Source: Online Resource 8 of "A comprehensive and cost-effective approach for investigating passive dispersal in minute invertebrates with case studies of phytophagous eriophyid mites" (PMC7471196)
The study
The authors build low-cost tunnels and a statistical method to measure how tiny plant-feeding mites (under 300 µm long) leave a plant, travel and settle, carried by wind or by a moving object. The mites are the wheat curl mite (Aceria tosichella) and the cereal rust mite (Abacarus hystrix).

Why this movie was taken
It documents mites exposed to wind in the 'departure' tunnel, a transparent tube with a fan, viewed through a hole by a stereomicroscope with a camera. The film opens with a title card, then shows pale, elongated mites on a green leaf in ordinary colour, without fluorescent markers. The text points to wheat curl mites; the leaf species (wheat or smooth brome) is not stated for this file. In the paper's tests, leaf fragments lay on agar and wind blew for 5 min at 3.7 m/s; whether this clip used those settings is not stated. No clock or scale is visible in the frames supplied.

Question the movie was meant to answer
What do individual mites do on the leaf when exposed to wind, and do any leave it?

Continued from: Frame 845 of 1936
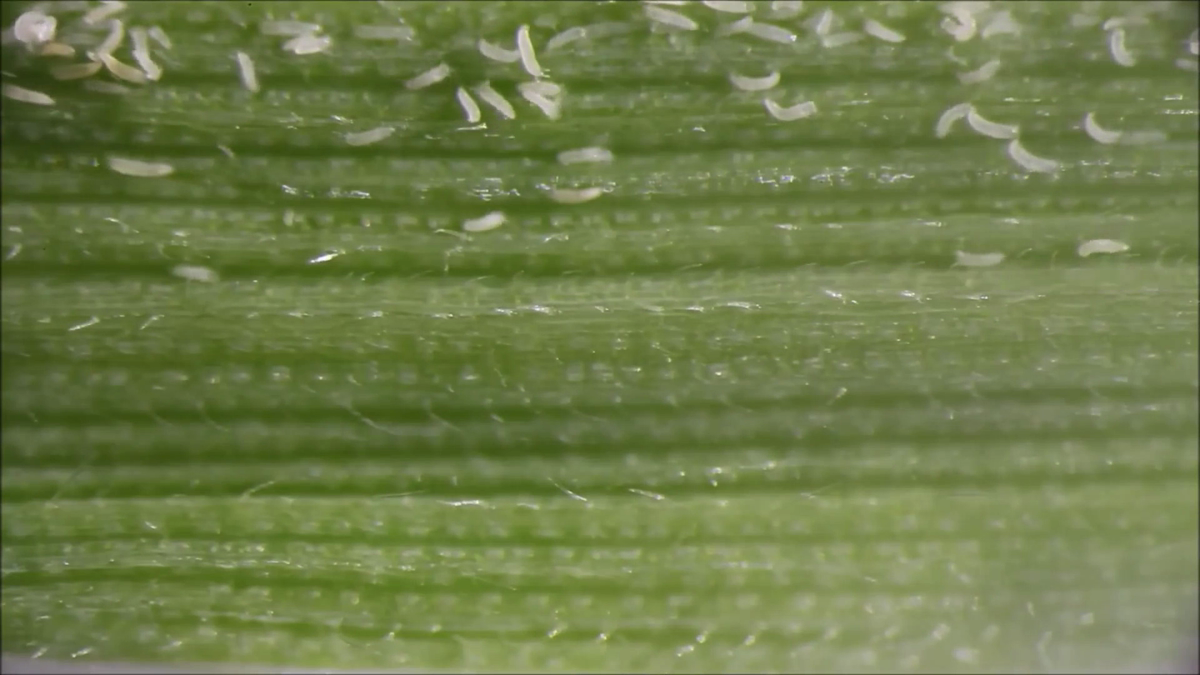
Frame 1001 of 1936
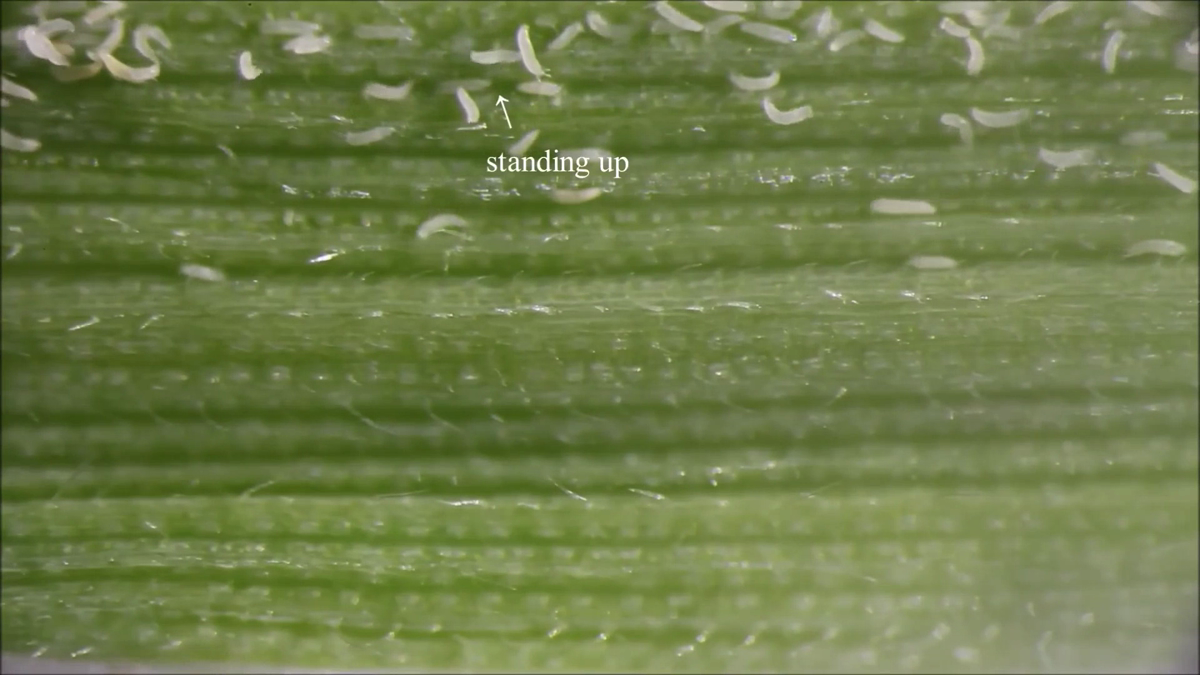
The mites keep turning and walking, and the chain comes apart without a launch: one member bends away, its partner settles along a groove and the third moves off alone. This weakens the support I gave the "collective" label at frame 845, because the link proved temporary.

The film now names "standing up", the posture that should lift a mite into faster air. Its arrow falls among several mites, so the target is unclear. The nearest lies flat after swinging out of a side-by-side pair. Its former partner stays tilted across the groove and its shadow darkens the blade beside it, so that mite is probably already raised, without being lost. The label may again anticipate the act; an overhead view also hides height.

The mite below the "feeding" one swings through nearly half a turn with little displacement, then arches. That suggests one end grips while the other searches or turns. Walkers travel opposite ways along grooves, and one on the far leaf margin passes out of view at walking pace, so it is not a wind departure. The "feeding" mite stays put.

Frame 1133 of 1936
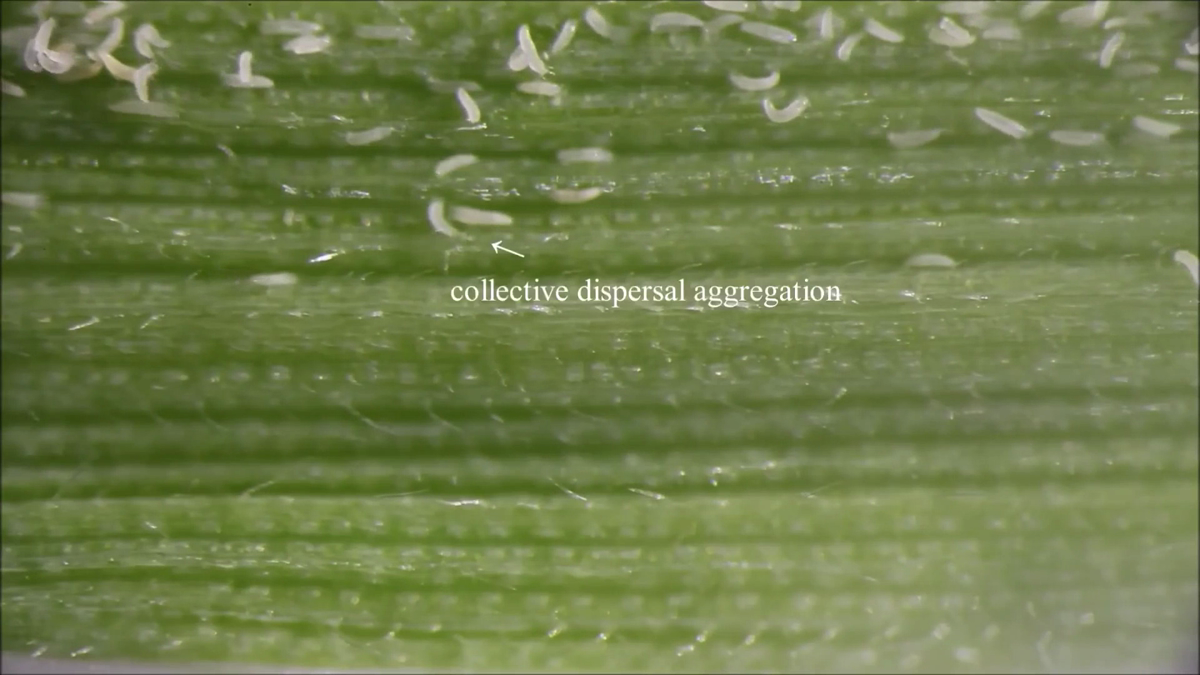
A new contact group is being assembled by walking, with no clear departure. One mite travels steadily along a groove across empty blade, then slows and stops almost end-on against the mite below the "feeding" one. That mite straightens from its arch, then curls into a crescent across the walker's path, while a third, on its way out of the crowd, creeps up close by. The film labels them a "collective dispersal aggregation". Attraction by touch or odour could bring mites together, but grooves may simply channel walkers into one another, and earlier contacts here were brief.

The "standing up" label now has a plausible target: the flat mite beyond the arrow swings against its upright neighbour and, from about frame 1050, looks short and round, as a rising body would from above. It remains attached, as does another mite held at one tilt throughout. In other work, about 4% of wheat curl mites stood erect in wind, more than without it [PMC5478656]. Meanwhile a small mite creeps slowly in the opposite direction, so wind is not dictating travel, and the "feeding" mite stays put.

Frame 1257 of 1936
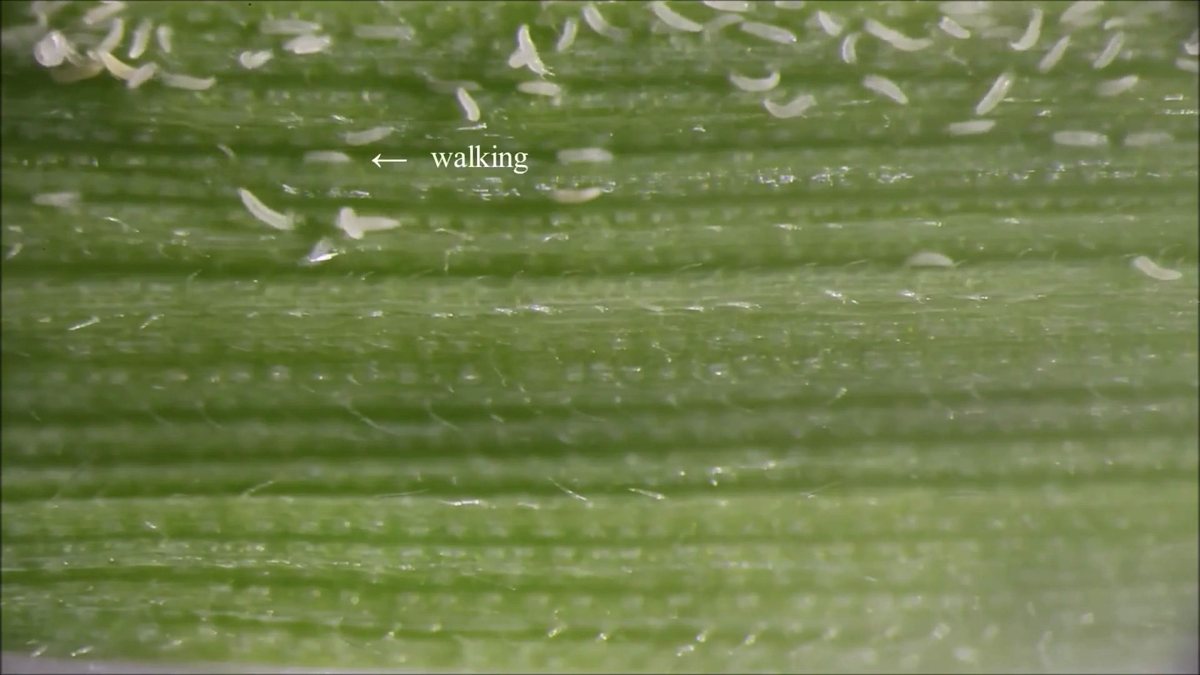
The new contact group becomes a moving unit, though not an airborne one. The crescent-shaped mite swings against the walker's front end and overlaps it, then looks short and thick, as a raised or tightly curled body would from above. The pair then advances together along the groove in the walker's original direction, covering more than a body length. The walker is probably pushing or carrying its partner on its own legs. This contact outlasts a passing collision, so it supports the "collective" label better than the chain did, and a raised partner would meet faster air. Wind could help push the pair, but the motion is slow and steady.

The third mite turns away and follows a neighbouring groove, earning the label "walking". Meanwhile a mite from the crowd crosses grooves the opposite way and nears the pair, as the small creeper bends up toward it. Attraction is possible, but so is chance. Several groove-aligned mites stay put, and no departure is evident.

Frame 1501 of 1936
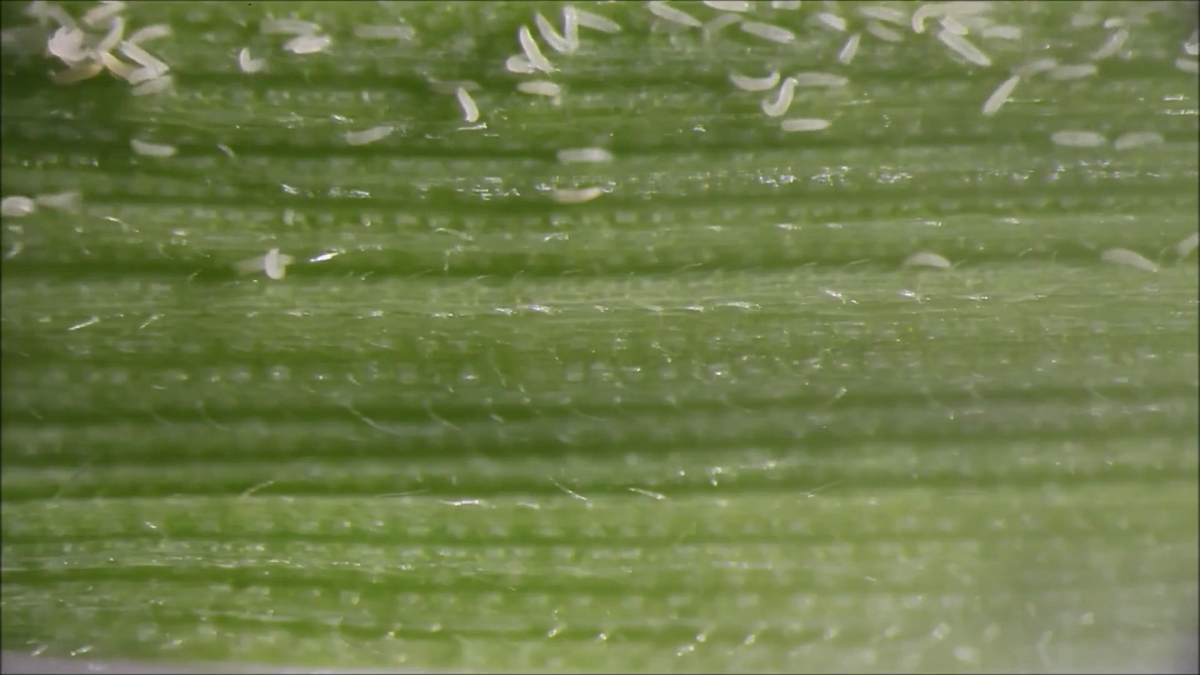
The walking mite is now probably carrying its partner rather than pushing it: the curled mite sits across its back, with the carrier's flat body showing on either side. The two advance steadily along the groove for several body lengths, passing a stationary mite, and reach the edge of view still joined. The rider's looped, thickened outline fits a body held above the leaf, where air is faster, yet neither is blown off. This strengthens the "collective" reading, although clinging after a chance encounter remains possible.

A second pair forms in a similar way. The mite from the crowd meets the small creeper, swings around it, and ends as a short body across it, shifting slowly in the same direction.

The "walking" mite also continues that way, but another enters along its groove from the opposite direction, turns across the ridges and joins the large clump. Opposite paths argue against wind simply pushing the mites. The "feeding" mite stays put, and no departure is evident.

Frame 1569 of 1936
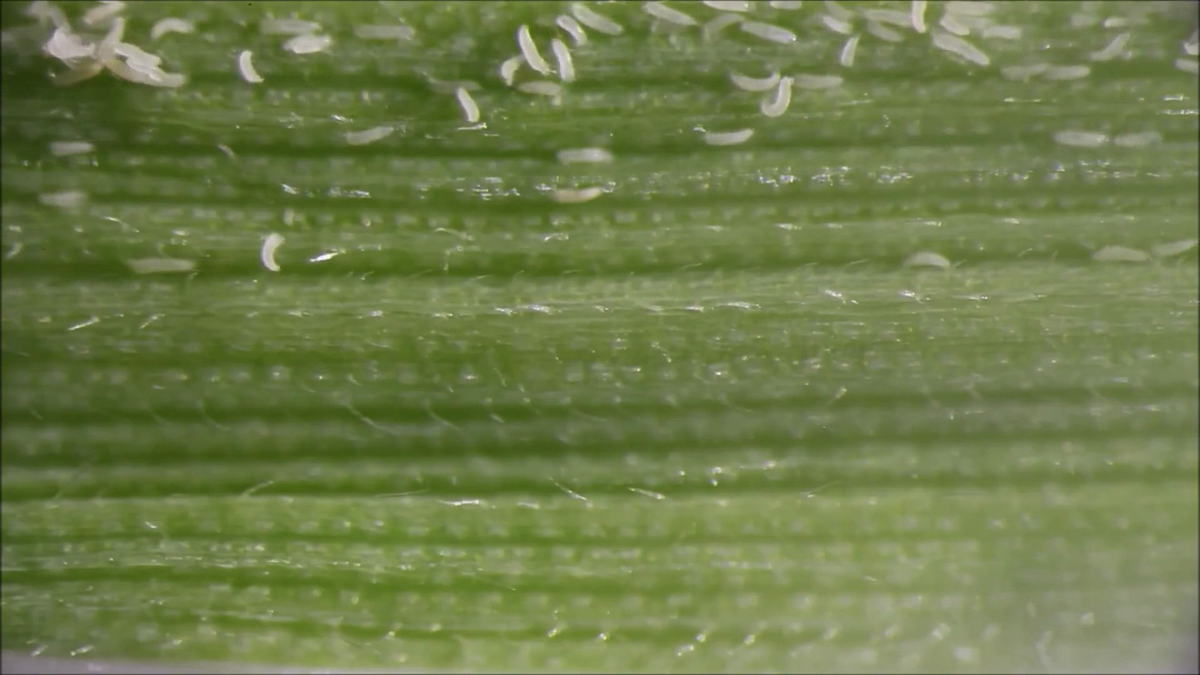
Wind probably carries a single mite off this part of the leaf. A walker leaves the crowd, crosses several grooves, slows as it turns along one, and then is gone within about four frames, between frames 1561 and 1565. It was several body lengths inside the view, too far to walk out in that time. Its neighbours hardly move, and no new mite appears on the visible blade. The mite about four body lengths ahead on the same line is another walker, present all along. Whether the lost mite left the leaf or landed out of view or among the crowd cannot be seen. The loss followed walking, without obvious rearing, which suggests that lifting the feet to step may be riskier than posture. By contrast, the mite labelled "standing up", short and round for several hundred frames, begins to uncurl and is still attached.

The first carrier and rider pass out of view still joined, at walking pace, so their fate is unknown. The second pair separates: the lower mite slides from beneath its partner and walks on along the groove, while the rider stays behind as a longer crescent across it. Its earlier short outline was therefore probably posture, a curled or raised body. This pairing was temporary, weakening the case for joint dispersal. Many groove-aligned mites stay put.

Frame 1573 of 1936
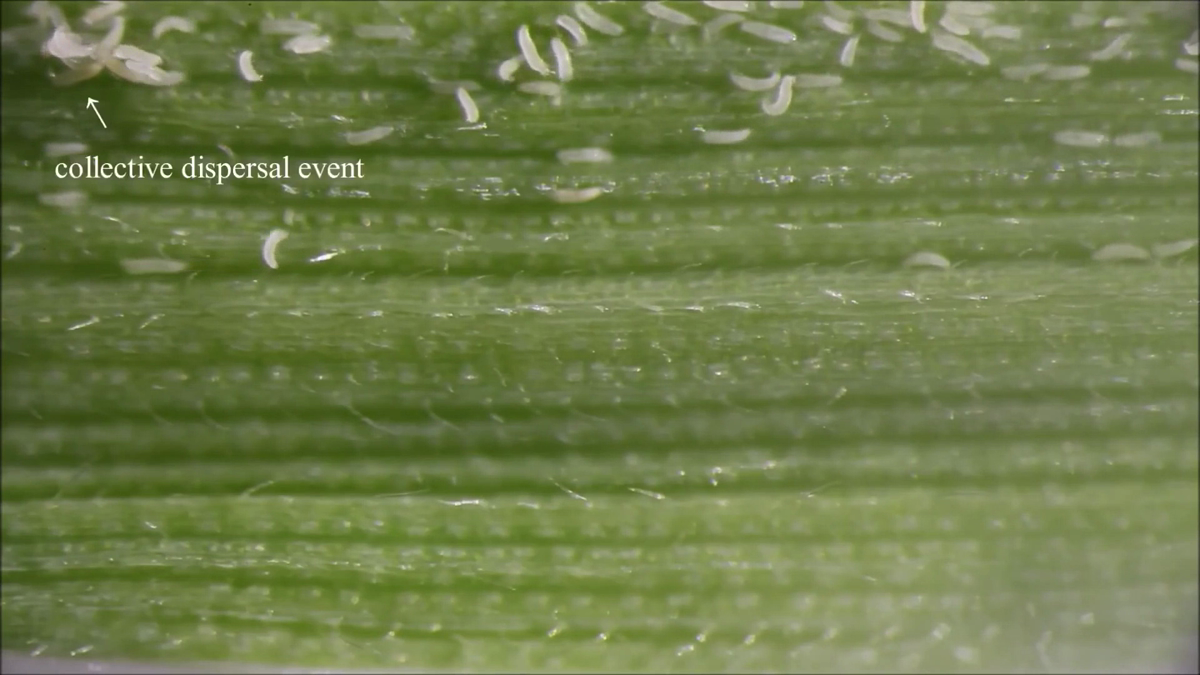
The large clump is still attached. The film now marks it as a "collective dispersal event", a stronger claim than the earlier "aggregation" labels, but its overlapping, splayed bodies hardly change over these four frames. As with "blown away", the label probably anticipates a loss.

If the clump does go, drag on several piled bodies may be borne by the few mites actually gripping the leaf, so failure of those footholds could release the whole group. Several members vanishing together would support this, whereas losses one by one would suggest separate failures of grip among crowded mites. Even a joint loss would not show that the mites had gathered in order to leave.

Elsewhere, the mite that slid from beneath its partner creeps a little farther along its groove, while the former rider stays behind as a crescent across the ridges. This slow, independent movement again fits walking, and their separation holds.

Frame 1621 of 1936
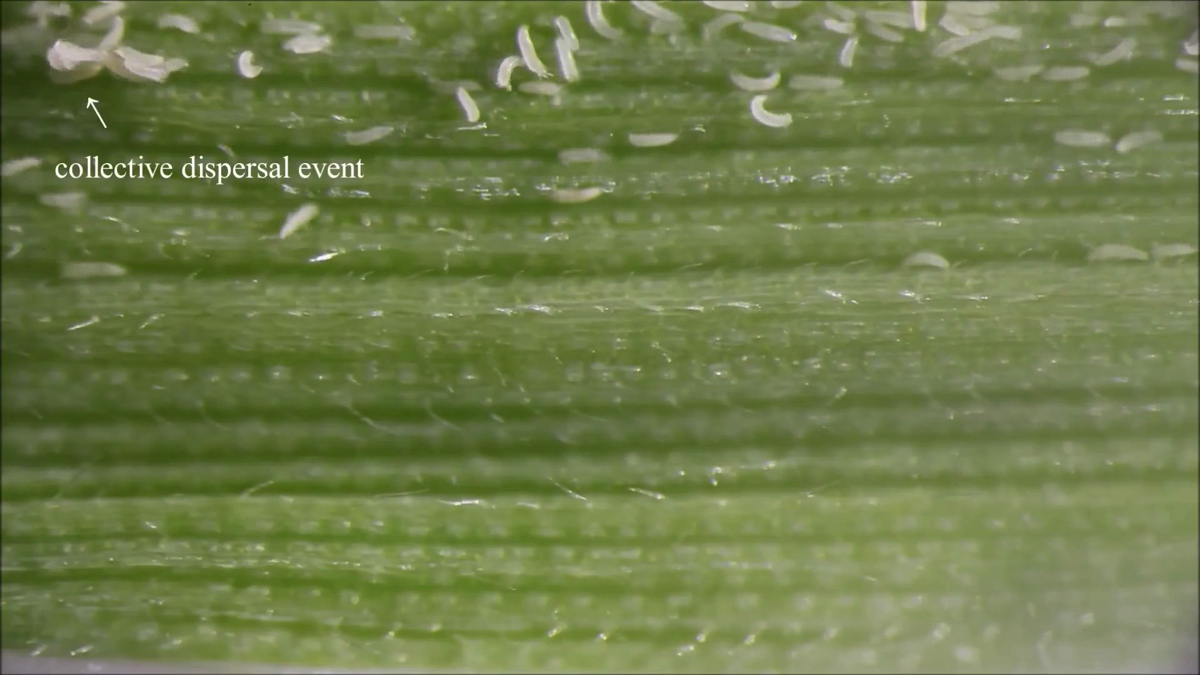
The clump is still holding to the leaf, so the announced "collective dispersal event" has not yet happened. Its members keep working against each other: bodies on one side draw into a tighter bundle while those on the other splay, without the group shifting. Some feet or tail lobes are probably still anchored beneath the pile.

Away from it, a hooked mite breaks contact with its neighbour in a telling way. One end stays nearly fixed while the other swings away across the grooves, the body briefly looking short, as if raised, before stretching out and curling into a crescent. This fits an anchored end with a searching free end, and such lifting did not cost it its hold.

The mite that slid from beneath its partner walks on along its groove, and another walks the same way toward two stationary mites. The former rider straightens and moves across the ridges, confirming that the pair has dissolved. Walking and re-gripping explain these movements; no departure is visible.

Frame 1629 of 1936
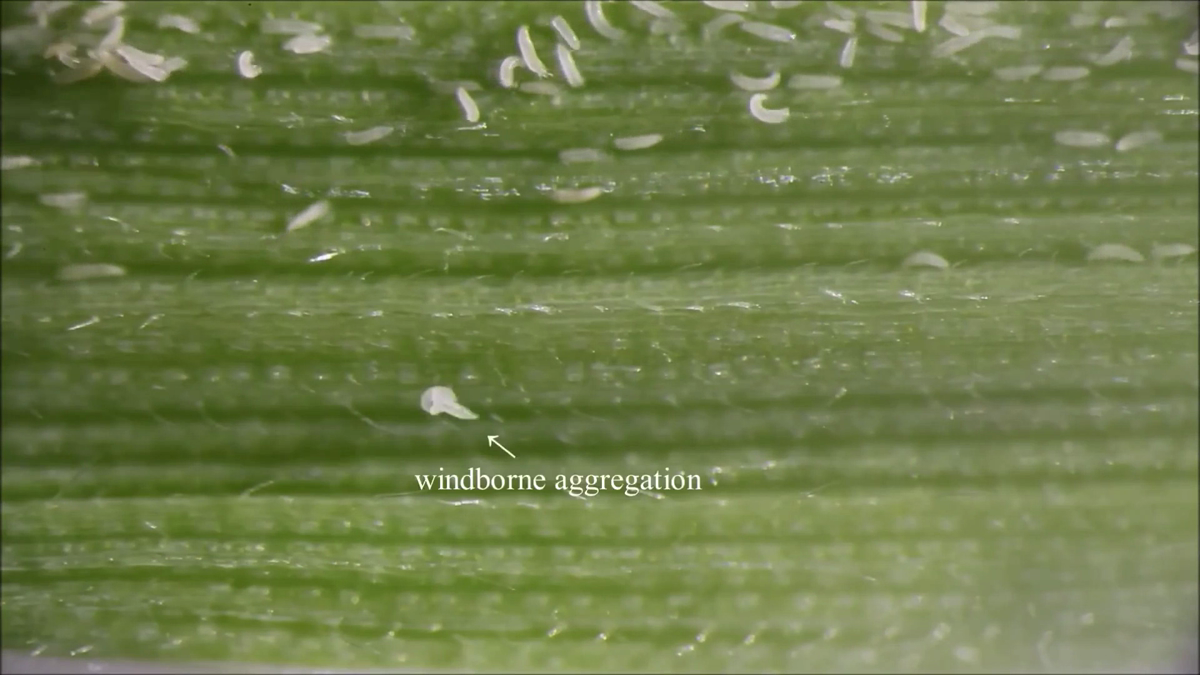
Part of the clump has now lost its hold, almost certainly to the wind, and several mites move off as one body. The rounded knot that had been tightening at one side first shifts to just below its neighbours, its shadow already falling clear of it, then within about four frames lies roughly eight body lengths from where it began, across many grooves and far too fast for walking. Nearby walkers barely move, so a film jump is unlikely. Its loss uncovers tan bodies beneath, which stay on the leaf.

This meets the test set at frame 1573: members were lost together, while the splayed ones stayed anchored. The piled bodies were probably gripping one another more firmly than the leaf, so drag on the whole bundle fell on few footholds. The compact mass with one projecting end suggests they remain entangled, though individuals cannot be counted.

The film names it a "windborne aggregation". It is over the blade, but its shadow falls more than two body lengths away, so it is held well above the surface, perhaps caught on leaf hairs or supported by one of its members. Joint detachment is shown; gathering in order to leave is not.

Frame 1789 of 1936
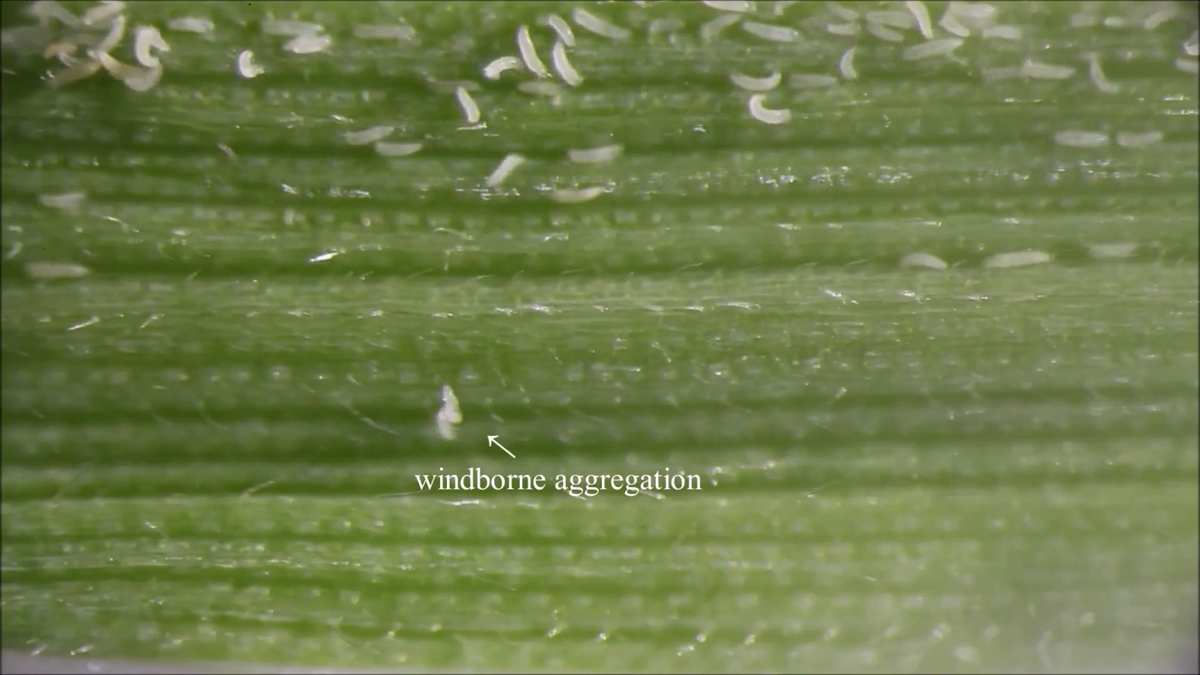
The windborne bundle has been stopped over the same leaf and its mites are still moving together, so this flight was a short relocation rather than a departure. The bundle stays within about a body length of where it stopped, but it comes down: at first its shadow lies more than two body lengths to one side with a clear gap between, then the shadow creeps back until it nearly meets the bodies. The mites were probably caught on leaf hairs or stacked on a supporting member, then bent and climbed downward to the blade. Over the same period their outline changes from bodies lying side by side in a compact oval to a narrower knot stretched across the grooves, although wind rocking a snagged mass could contribute. No member is seen walking away, but the smaller outline could mean tighter packing, tilting or an unseen loss.

The mites left in the large clump splay and curl but stay anchored, so the detached bundle did not pull them all away. Elsewhere, one walker follows a groove, then turns across the ridges toward the crowd; another passes it in the opposite direction and stops beside the stationary "feeding" mite. Two others creep in file along one groove, still apparently under their own control.

